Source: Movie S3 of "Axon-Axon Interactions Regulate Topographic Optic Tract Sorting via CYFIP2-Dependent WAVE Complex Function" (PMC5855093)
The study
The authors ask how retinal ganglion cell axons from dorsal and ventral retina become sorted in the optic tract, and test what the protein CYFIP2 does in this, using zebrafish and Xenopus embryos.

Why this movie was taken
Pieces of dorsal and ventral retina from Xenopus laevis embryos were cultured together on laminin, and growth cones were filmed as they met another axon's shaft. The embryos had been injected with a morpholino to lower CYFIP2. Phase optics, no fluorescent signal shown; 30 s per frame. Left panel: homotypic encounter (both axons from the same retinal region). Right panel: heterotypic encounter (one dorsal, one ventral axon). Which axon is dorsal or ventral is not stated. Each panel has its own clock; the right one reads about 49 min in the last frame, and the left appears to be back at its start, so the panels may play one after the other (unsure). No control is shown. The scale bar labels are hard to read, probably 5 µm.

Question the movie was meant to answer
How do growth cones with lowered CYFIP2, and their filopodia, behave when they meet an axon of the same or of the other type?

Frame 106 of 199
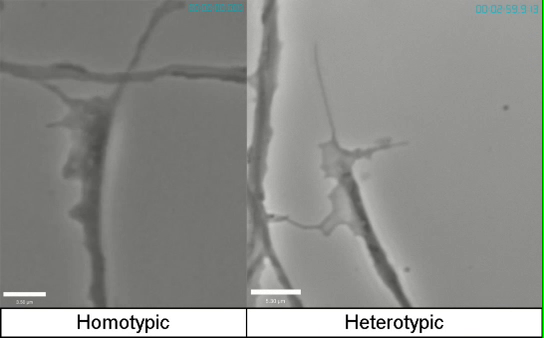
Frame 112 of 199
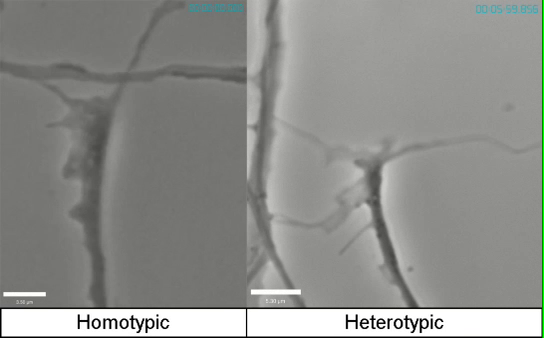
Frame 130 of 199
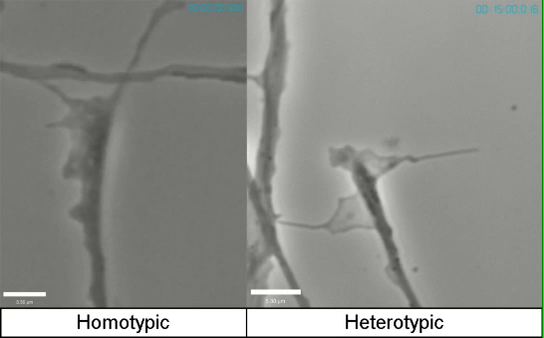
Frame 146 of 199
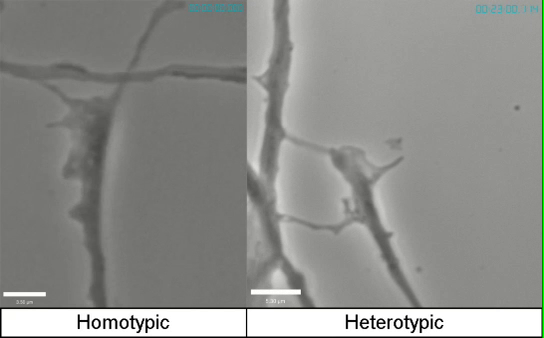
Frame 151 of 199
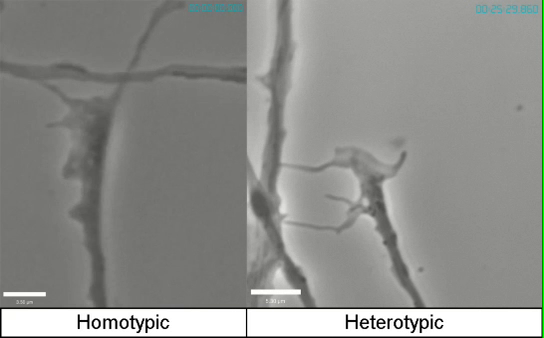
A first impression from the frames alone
One tether seems fixed both to the axon and to the laminin, and swaps its strands. Seen: relative to substrate specks, the bend stays within about half a micrometre from 3 min to the end, while the trunk moves by micrometres and the web behind the bend changes completely. At about 2.5, 8 and 37 min a straight strand from the same shaft site replaces or joins the bent one. Known: filopodia bind laminin through integrins, and neurites in culture can zipper together or apart. Inference: a second adhesion at the bend takes up the pull, so contact with the axon may steer the body less than a direct tether would. The strand exchange suggests several filaments share one shaft site and zip or unzip.

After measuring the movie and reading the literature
A tether pinned to axon and dish
In one growth cone, a thread joining it to another nerve fibre is also held at a fixed point part-way along, apparently by the dish, and three times in 49 minutes the strand left that point and came back.

What could not be tested comes first. There is no adhesion marker, no cutting experiment and no imaging faster than 30 s, so what holds the bend, and whether it carries load, is inference from phase images of one growth cone.

A growth cone touching another axon is usually pictured as holding it by simple threads. Here the lower thread also has a fixed bend. The panel is frozen to frame 100, then runs about 49 min. With drift removed on one dot and checked on another, the bend scatters by 0.07 x 0.10 µm in 87 frames, while the trunk beside it ranges over 2.6 µm. The web behind it shrinks from a sheet to a zig-zag thread. The bend is not perfectly fixed: it creeps 0.28 µm, and its height follows the trunk weakly (r -0.45).

The decisive frames are the five, in three episodes, when the shaft strand runs straight and misses the bend. In 5 of 5 the bend does not jump, and in 5 of 5 the stub left there ends at the same second spot, about 2 µm nearer the shaft, though the episodes lie up to 35 min apart. A free junction losing one arm should move. Attachment to the substrate is therefore the best reading (0.8); debris under the bend is not excluded.

How the strand returns is less clear. One episode is resolved: the stub reaches the straight strand near the shaft, a loop forms and closes (117-122). Two take a single frame. The paper's own elongation speed for depleted filopodia, about 0.11 µm/s (Fig. S2F), would let a stub regrow the whole way in that time, so zippering is supported in only one of three. Steering is not supported: the trunk moved oppositely in two episodes and barely in the third.

A fixed knee, without seen exchange, occurs in one of three other movies: mmc3 panel D, 18 of 18 frames, about 9 min, with no depletion stated. This argues against a knockdown-specific structure, on one cell each.

The source draws this tether (Fig. 3C), plots longer contacts and shows longer-lived, more often pausing filopodia (Fig. S2). No figure or passage examined shows an anchor or strand exchange. Filopodium shaft adhesions (PMC4167701) and axon zippering (PMC5478281) are known. What is left is a clear single example of both kinds at one axon contact, and a caution, untested here, that one contact site need not be one filopodium.

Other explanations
1. Free three-way junction in force balance (0.04). For: slight coupling to the trunk. Against: no shift in 5 of 5 strand-off frames.
2. Debris or a substrate flaw under the bend (0.13). For: the spot is reused in 3 of 3 episodes and precedes the bent tether. Against: no separate speck in temporal medians, but the tether covers it, so not excluded.
3. Retraction and regrowth without zippering, as the cause of the two one-frame exchanges (about 0.5). For: the paper's Fig. S2F plots depleted filopodia elongating at about 0.11 µm/s, roughly 3.4 µm per frame, enough for a stub to cover the approximately 3.5 µm to the shaft; the stub end does extend at 117-118. Against: doubled strands and loop closing at 119-122, in one episode only.
4. Registration, focus or frozen-frame artefact (0.03). Against: second dot, moving frames from 101 on, four of five strand-off frames sharp.
5. Special effect of CYFIP2 loss: cannot tell. A fixed knee in mmc3 panel D argues against it; one cell each.

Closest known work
Nearest opened: PMC4167701 (passages), integrin-marked filopodium shaft adhesions in fibroblasts that mature as the lamellipodium advances and retracts. Same: fixed spots on a filopodium beside a moving web. Differs: cell type, marker, no axon contact.
PMC5478281 (passages): axons zip and unzip by tension against adhesion. Differs: whole axons, not filopodia.
PMC5651867 (passages): filopodia re-extend with sharp direction changes after integrin/myosin X gather at the tip. Differs: no axon contact, overexpression.
PMC5855093 (source, opened): draws the tether, plots contact times.
PMC6758076, Steketee and Tosney 2002: could not be opened, title only; likely near the anchor half.
PMC3012734: abstract from search only.
Left as new: in one cell, a filopodium held both on another axon and at two fixed spots, with the shaft strand leaving and returning three times.

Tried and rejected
Two-dot registration lost the second dot near the trunk; redone on one dot. Steering: three events, two opposite and one flat, no claim. A control feature for the bend detector gave no usable numbers. The first knee measure for mmc3 panel D kept reporting a knee after the tether had gone, so it was dropped for one that requires an unbroken limb. My earlier statement that this knee looked less fixed was by eye and is withdrawn: 18 of 18 frames lie within 3 px. My earlier statement that strand-off frames were all sharp is corrected: 105 is blurred. Zippering as the main route of exchange is narrowed to one of three episodes.

